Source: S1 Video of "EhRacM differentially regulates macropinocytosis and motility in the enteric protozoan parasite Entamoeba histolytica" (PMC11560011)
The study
The authors silence genes for Rho/Rac small GTPases, a family of actin cytoskeleton regulators, in trophozoites of the parasitic amoeba Entamoeba histolytica, and test what this does to fluid uptake (macropinocytosis) and cell movement. One of these genes is EhracM.

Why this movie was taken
It is the motility assay. Live trophozoites, loaded with CellTracker Deep Red dye (cells shown in magenta), move on a glass-bottom plate in BIS growth medium at 37°C, filmed with a CQ1 confocal image cytometer. Lines are the software's track of each cell. Two strains appear one after the other, labelled in the frame: A, control carrying the empty silencing vector (psAP2 mock); B, EhracM gene silenced. A clock is printed at the top left: it reads 0 in the first frame (A) and 4 min 24 s in the last usable frame (B). The methods state 1 s intervals and 100 time points, but the figure legend says 300 s, so the exact interval is unsure. Scale bar 21 µm.

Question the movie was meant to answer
How do the amoebae move over the glass, and does movement differ between the two strains?

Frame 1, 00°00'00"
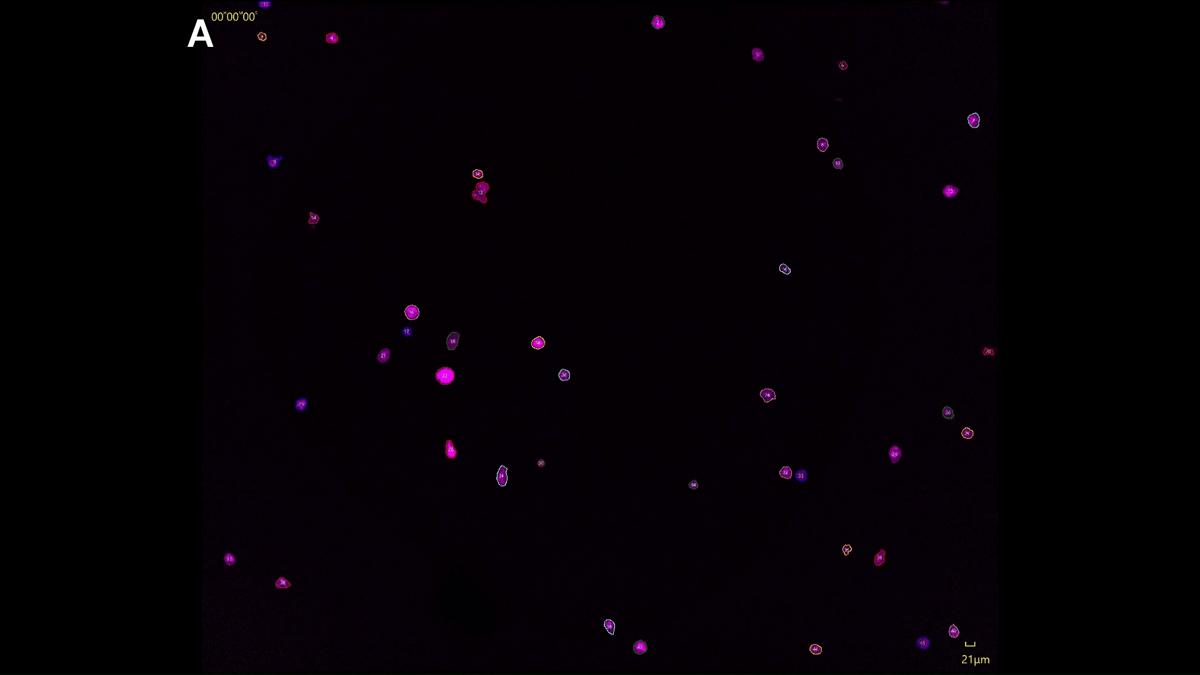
Entamoeba histolytica trophozoites crawl as single cells, and this control strain, carrying the empty silencing vector, sets the baseline for that movement. From other work, a trophozoite moves by squeezing its actin-myosin cortex, so that pressurised cytoplasm pushes out a broad, often bleb-like front. Fresh actin then stabilises the front, adhesions grip the substrate, and myosin II pulls in the rear. Rho/Rac GTPases switch between GTP- and GDP-bound states to decide where and when actin assembles. The same cortex builds macropinocytic cups, so losing one GTPase such as EhracM could affect drinking, crawling or both.

At time zero about forty well-separated amoebae lie on the glass, most roughly 15–40 µm across, with only a few touching, so most have room to move without collisions. Their shapes differ: several are round, including the large, strongly labelled cell 22, while cell 28 and the amoeba between it and small cell 30 are elongated, as expected of polarised, crawling cells. Round cells may be resting, weakly attached or between protrusions. CellTracker fills the cytoplasm and does not report GTPase activity; its uneven signal probably reflects dye loading and cell thickness. No tracks have built up yet, so speed and direction are still unknown.

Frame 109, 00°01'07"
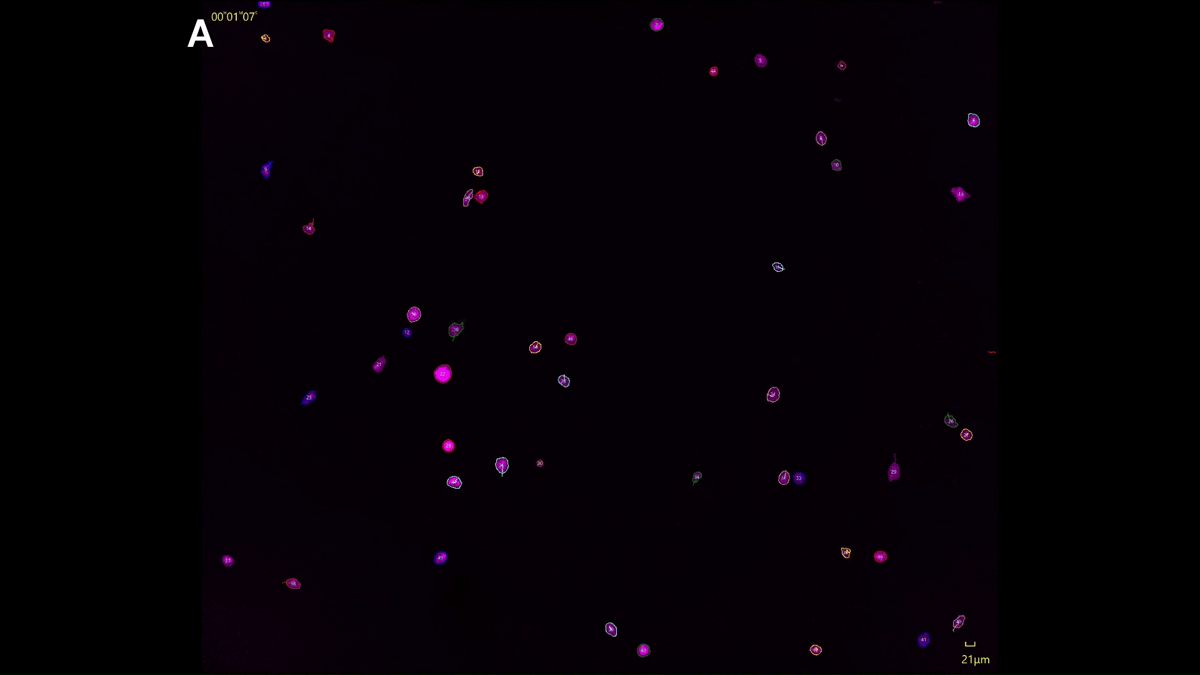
The control amoebae crawl each on its own course and at its own pace, and about half barely travel in this interval. By the printed clock, cells 14 and 18 and the elongated amoeba next to small cell 30 each moved roughly 20–25 µm in 67 s and cell 29 about 40 µm (around 0.3–0.6 µm/s), while round cell 22 barely shifted. Of 42 cells followed, 22 shifted less than 10 µm, so standing still is part of normal behaviour here. Headings differ between cells, so there is no sign of a shared drift or attractant.

The elongated amoeba advanced along its long axis while becoming broader, and cell 29 now tapers toward where it came from, probably a rear being drawn in by myosin II behind a wide front. Elongated cell 28 instead rounded up and moved little, so an elongated shape alone does not predict sustained travel.

The two-lobed object tracked as cell 12 separated into two cells, most simply touching neighbours parting, though a late division is possible. A few amoebae appeared within open areas without crawling in, probably settling from the medium into focus.

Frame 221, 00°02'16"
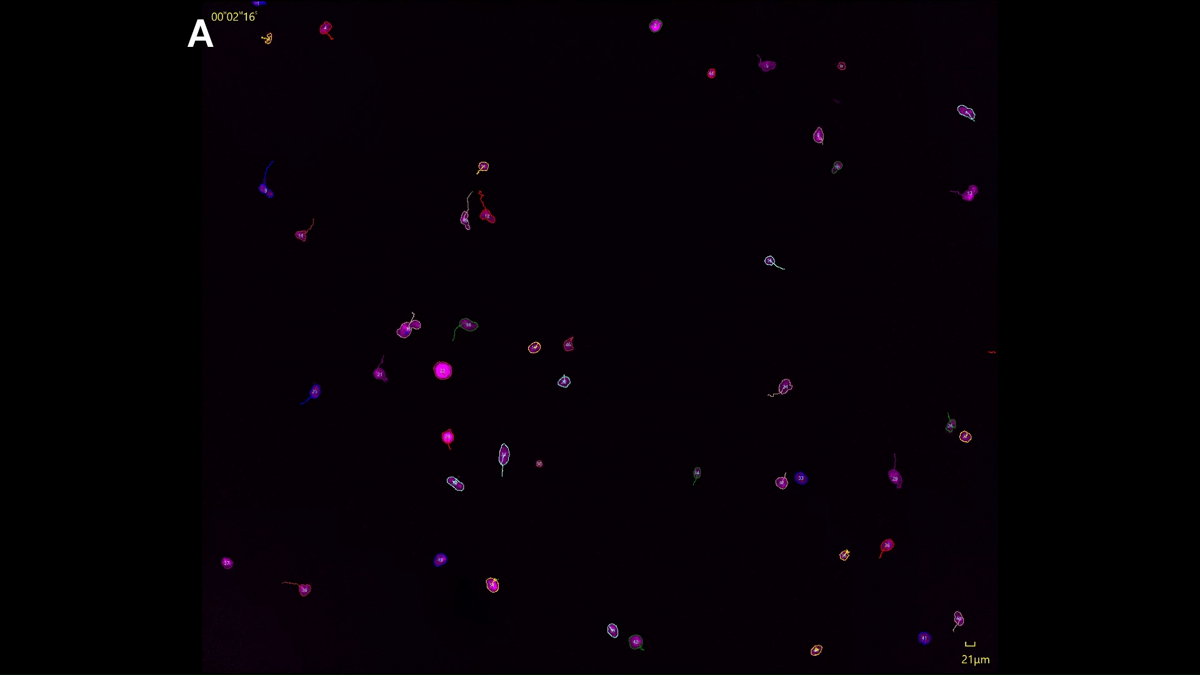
The control amoebae crawl in bouts rather than at a steady speed. Cell 29 slowed from about 40 µm in the first 67 s to roughly 12 µm in this 69 s, while cell 12 and its former partner each crossed about 40 µm on similar headings. Cell 14 kept its earlier pace, and cell 22 stayed round and nearly still.

Several round cells that had left little track elongated and set off, so rounding here is often a reversible pause. Probably one region of the cortex becomes dominant, from local actin assembly or weakening, and lets pressure push out a front. One cell just above cell 22 bent its path by more than a right-angle corner's half, as if a new front had replaced the old one.

A larger amoeba extended a lobe to its small neighbour, and the software now outlines them as one body. Contact or overlap is likeliest; fusion or engulfment cannot be judged. Another round cell appeared suddenly in open space, again consistent with settling.

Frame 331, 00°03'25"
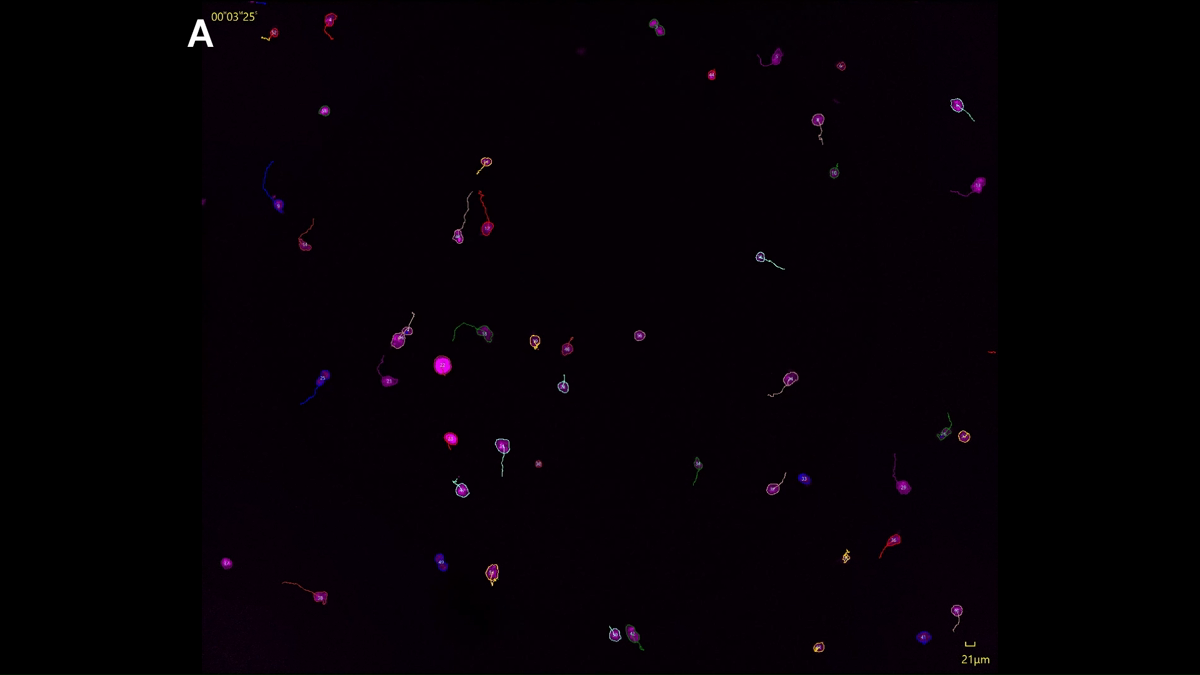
The control amoebae keep a front for tens of seconds but let it swing sideways, so many steer in curves. Cell 9 and cell 18, right of the small-large pair, each advanced about 40 µm along bending paths, while cells 14 and 21 turned noticeably. Probably new protrusions form beside the old front, where actin-based support keeps polarity from starting over. Cell 29 sped up to about 25 µm in 69 s, further evidence of bouts.

The amoeba between cells 22 and 30 shows this remodelling: its narrow body broadened at the front and put out short lobes in changing directions, yet it travelled only about 20 µm. Protrusion therefore does not always bring equal travel; adhesion and rear retraction probably limit it.

Round cell 2 at the top edge had been still, then in the last 11 s shot out a narrow lobe about 15 µm long, at roughly 5 µm/s. The lobe widened while the old body shrank, as expected if pressurised cytoplasm pours through a neck into a new front; division is unlikely. The small-large pair was outlined separately for a while, which argues against engulfment, but the small cell stayed against the larger one's rear. Cell 22 stayed round, with little displacement.

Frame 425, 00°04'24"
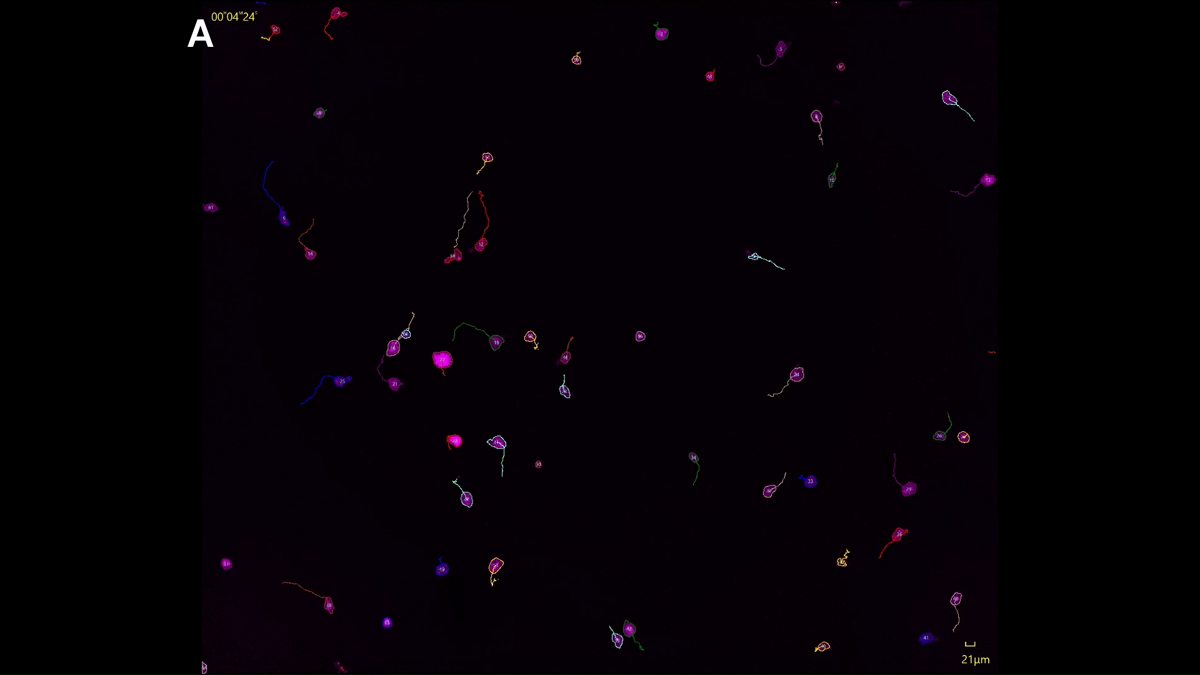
The control amoebae keep travelling in bouts and steer by pushing out new fronts at an angle to the old ones. Cell 25 shows the cycle most clearly: it budded a narrow lobe to one side of its former course, filled it while the old body shrank to a small rear knob, and drew that knob in, covering about 40 µm in 59 s along a curve. Cytoplasmic pressure probably fills each lobe before the rear is pulled up. Cell 12 advanced about 35 µm, while cell 29 slowed again to about 12 µm. The amoeba between cells 22 and 30 thrust a pointed lobe sideways but travelled only about 13 µm, probably because that lobe had yet to adhere or pull the rear after it. Even cell 22 became angular and shifted about 12 µm, so its cortex is not wholly passive.

Cell 2 at the top edge emptied its old body into the new lobe, became one rounded cell and moved about 17 µm, the same cycle at a slower pace. Cell 12's former partner stretched into lobes and was briefly outlined as two bodies, which broke its track; this is more likely a thin neck than division.

A small cell still clings to the rear of its larger neighbour, cell 16. Another amoeba sharpened where only a faint blur had been, supporting settling.

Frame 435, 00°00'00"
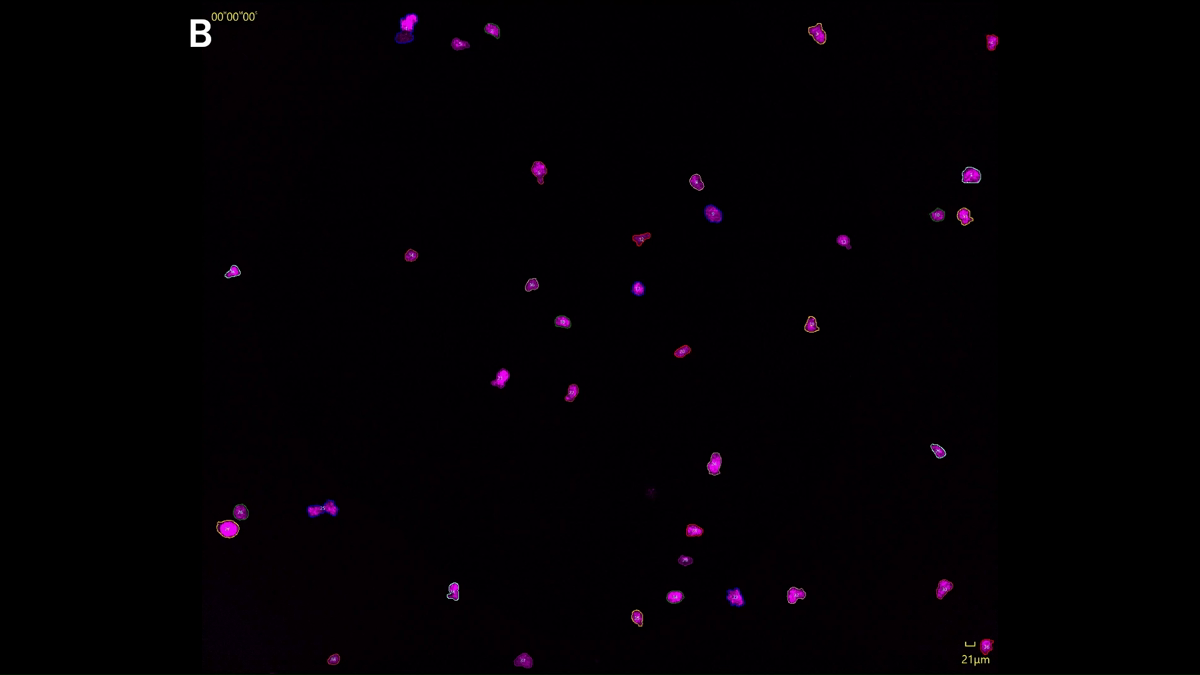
A separate population of trophozoites now appears, with EhracM silenced, so the clock and cell numbers restart and cell 12 or 25 here is not the control cell of that number. Lowering this GTPase has not stopped the amoebae from breaking their symmetry: alongside rounded cells, many bear lobes or a small knob, and cell 12 is three-lobed. Their cortex can therefore still deform locally, probably by blebbing or actin-driven protrusion, although a knob could be either a front or a rear being drawn in.

About forty amoebae lie at a similar spacing, so gross crowding or rounding is unlikely to dominate any difference in movement. They look larger than the controls: the median outline has the area of a 32 µm disc against 27 µm, and the small cells under about 25 µm are missing. Greater volume, flatter spreading, brighter dye or the culture's state could all explain this. Cell 25 is a dumbbell about 60 µm long; two touching cells, one stretched cell or late division would all look like this.

Without tracks, shape says nothing about speed. If EhracM helps stabilise fronts or limits competing ones, silencing should alter path length or turning; if other Rho/Rac proteins compensate, the paths should resemble the control.

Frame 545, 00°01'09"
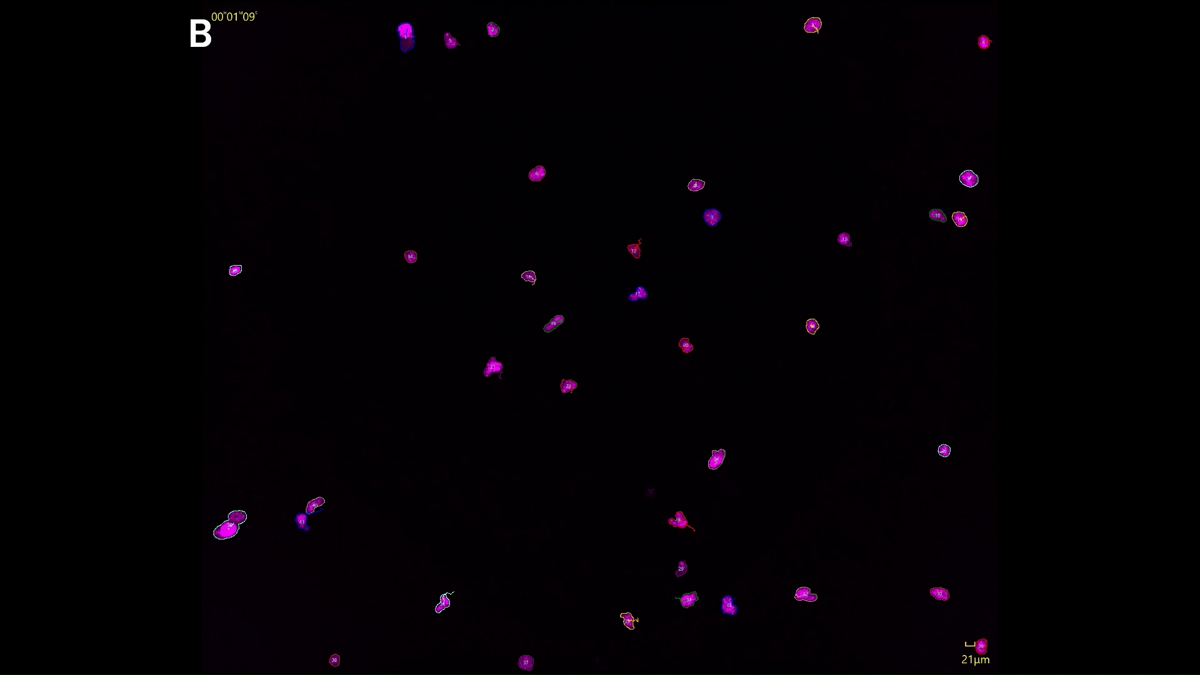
EhracM-silenced trophozoites are crawling about as far as the controls did in their first minute, but along more kinked paths. In 69 s the cell just above cell 29 moved about 38 µm and cells 12 and 21 about 28–30 µm, within the control's range. Only 13 of 36 cells shifted less than 10 µm, against about half of the controls. Moving cells typically swung their heading by nearly 40° between successive 20 s steps, against 10–15° in the control.

The cortex is highly active. Cell 24 stretched into a dumbbell within about 10 s, then drew in and rounded by 45 s, advancing only about 11 µm. Cell 21 repeatedly switched the direction of its lobes as it moved, at one moment bearing two at once. Probably fronts form in several places and compete, so each new one redirects the cell; whether low EhracM causes this is a guess from one field.

Dumbbell 25 bent and is now outlined as two adjacent bodies, which argues against one stretched cell; parting neighbours or late division remain possible. Cell 26 put out a lobe that touched its large neighbour at about 10 s and has stayed against it, with no sign of engulfment.

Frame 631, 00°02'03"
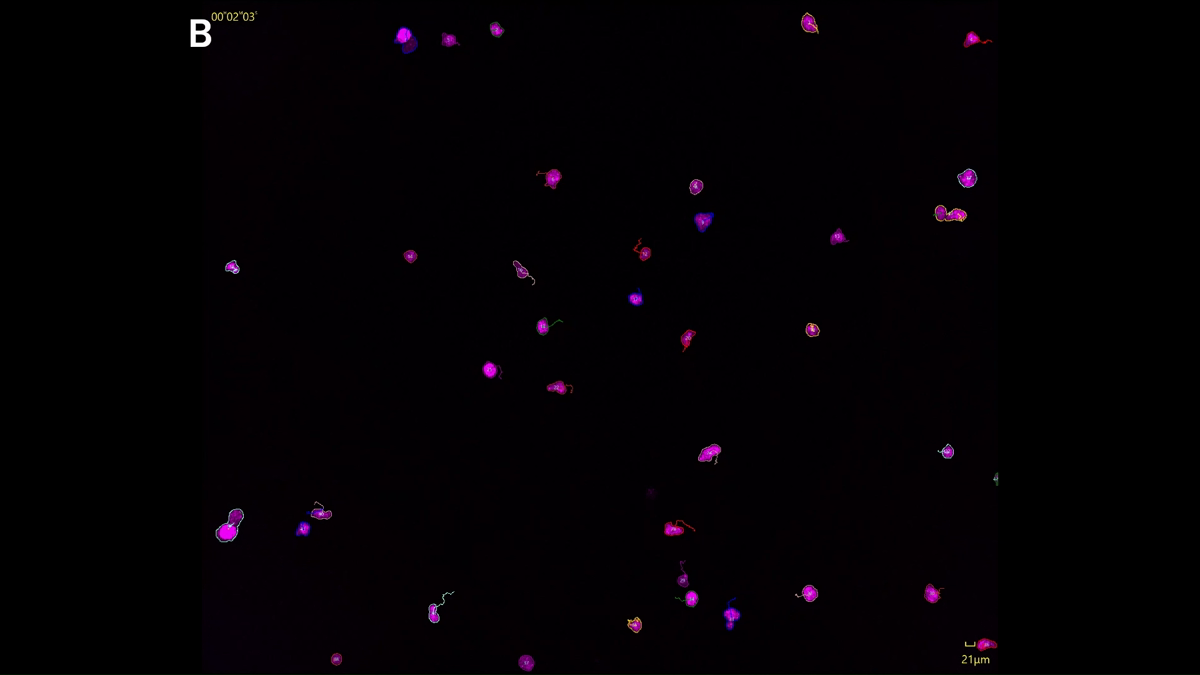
EhracM-silenced amoebae keep moving at about the same overall pace as in the first interval, while individual cells trade places between travelling and resting. The cell above and left of cell 12, barely displaced before, put out lobes and travelled about 35 µm in 54 s (0.6–0.7 µm/s), within the control's range. Cells 12, 22 and 29 each advanced about 20–27 µm. Other cells, including cell 21, became round and nearly still, so pausing persists, as in the control.

Fronts can form and drive travel without normal EhracM expression, but they often do not last. Cell 12 turned sharply; cell 18 advanced while shortening, then rounded and stalled after the first 25–30 s. Large cell 24, farther above cell 29, extended lobes in different directions within tens of seconds, ending only about 20 µm away. About a third of the measured heading changes between 20 s steps now exceed 60°, which almost never happened in the control. Probably new protrusions replace old fronts before the cell has gone far, so effort goes into turning.

Two neighbours near the right edge came into contact and are now outlined as one body, most simply touching rather than fusing.

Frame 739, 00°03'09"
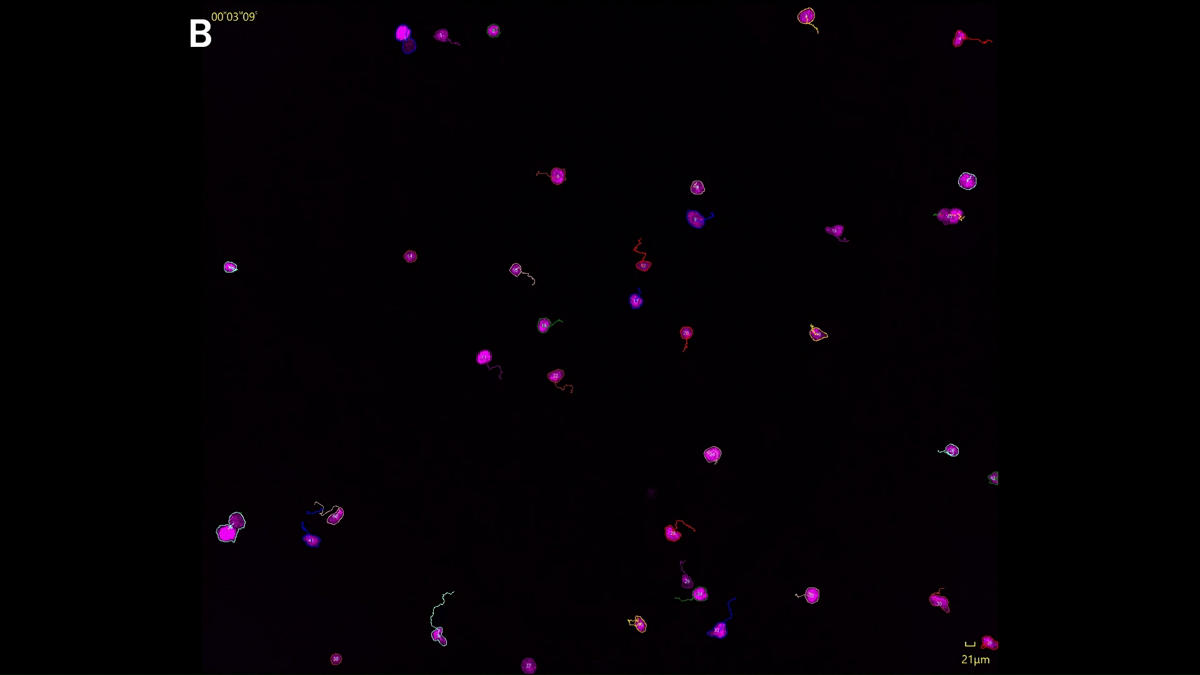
EhracM-silenced amoebae still crawl well individually, but the population remains split between travellers and cells that reshape almost in place. The long-tracked cell near the lower edge covered roughly 50 µm in 66 s (about 0.7–0.8 µm/s) and the cell with a long path to the right of 29 about 40 µm, matching the fastest control cells I measured. Cells 12, 21 and 22 each advanced about 25–30 µm. Cell 21 set off by alternately elongating and shortening, as expected if front extension and rear retraction take turns.

The runner above and left of cell 12 rounded and slowed to about 12 µm. Large cell 24, farther above 29, kept shifting its lobes, then rounded up only about 6 µm away. Its cortex is active, so weak adhesion or competing fronts probably limit travel, though control cells stalled similarly.

The touching pair near the right edge was outlined separately again before pressing close, which argues against fusion. Over the first three minutes the silenced cells' paths are no shorter than the controls' but much less straight: net distance divided by path length, in 20 s steps, has a median near 0.67 against 0.85. Loss of persistence, probably from unstable or competing fronts, explains the kinked tracks better than slow crawling.

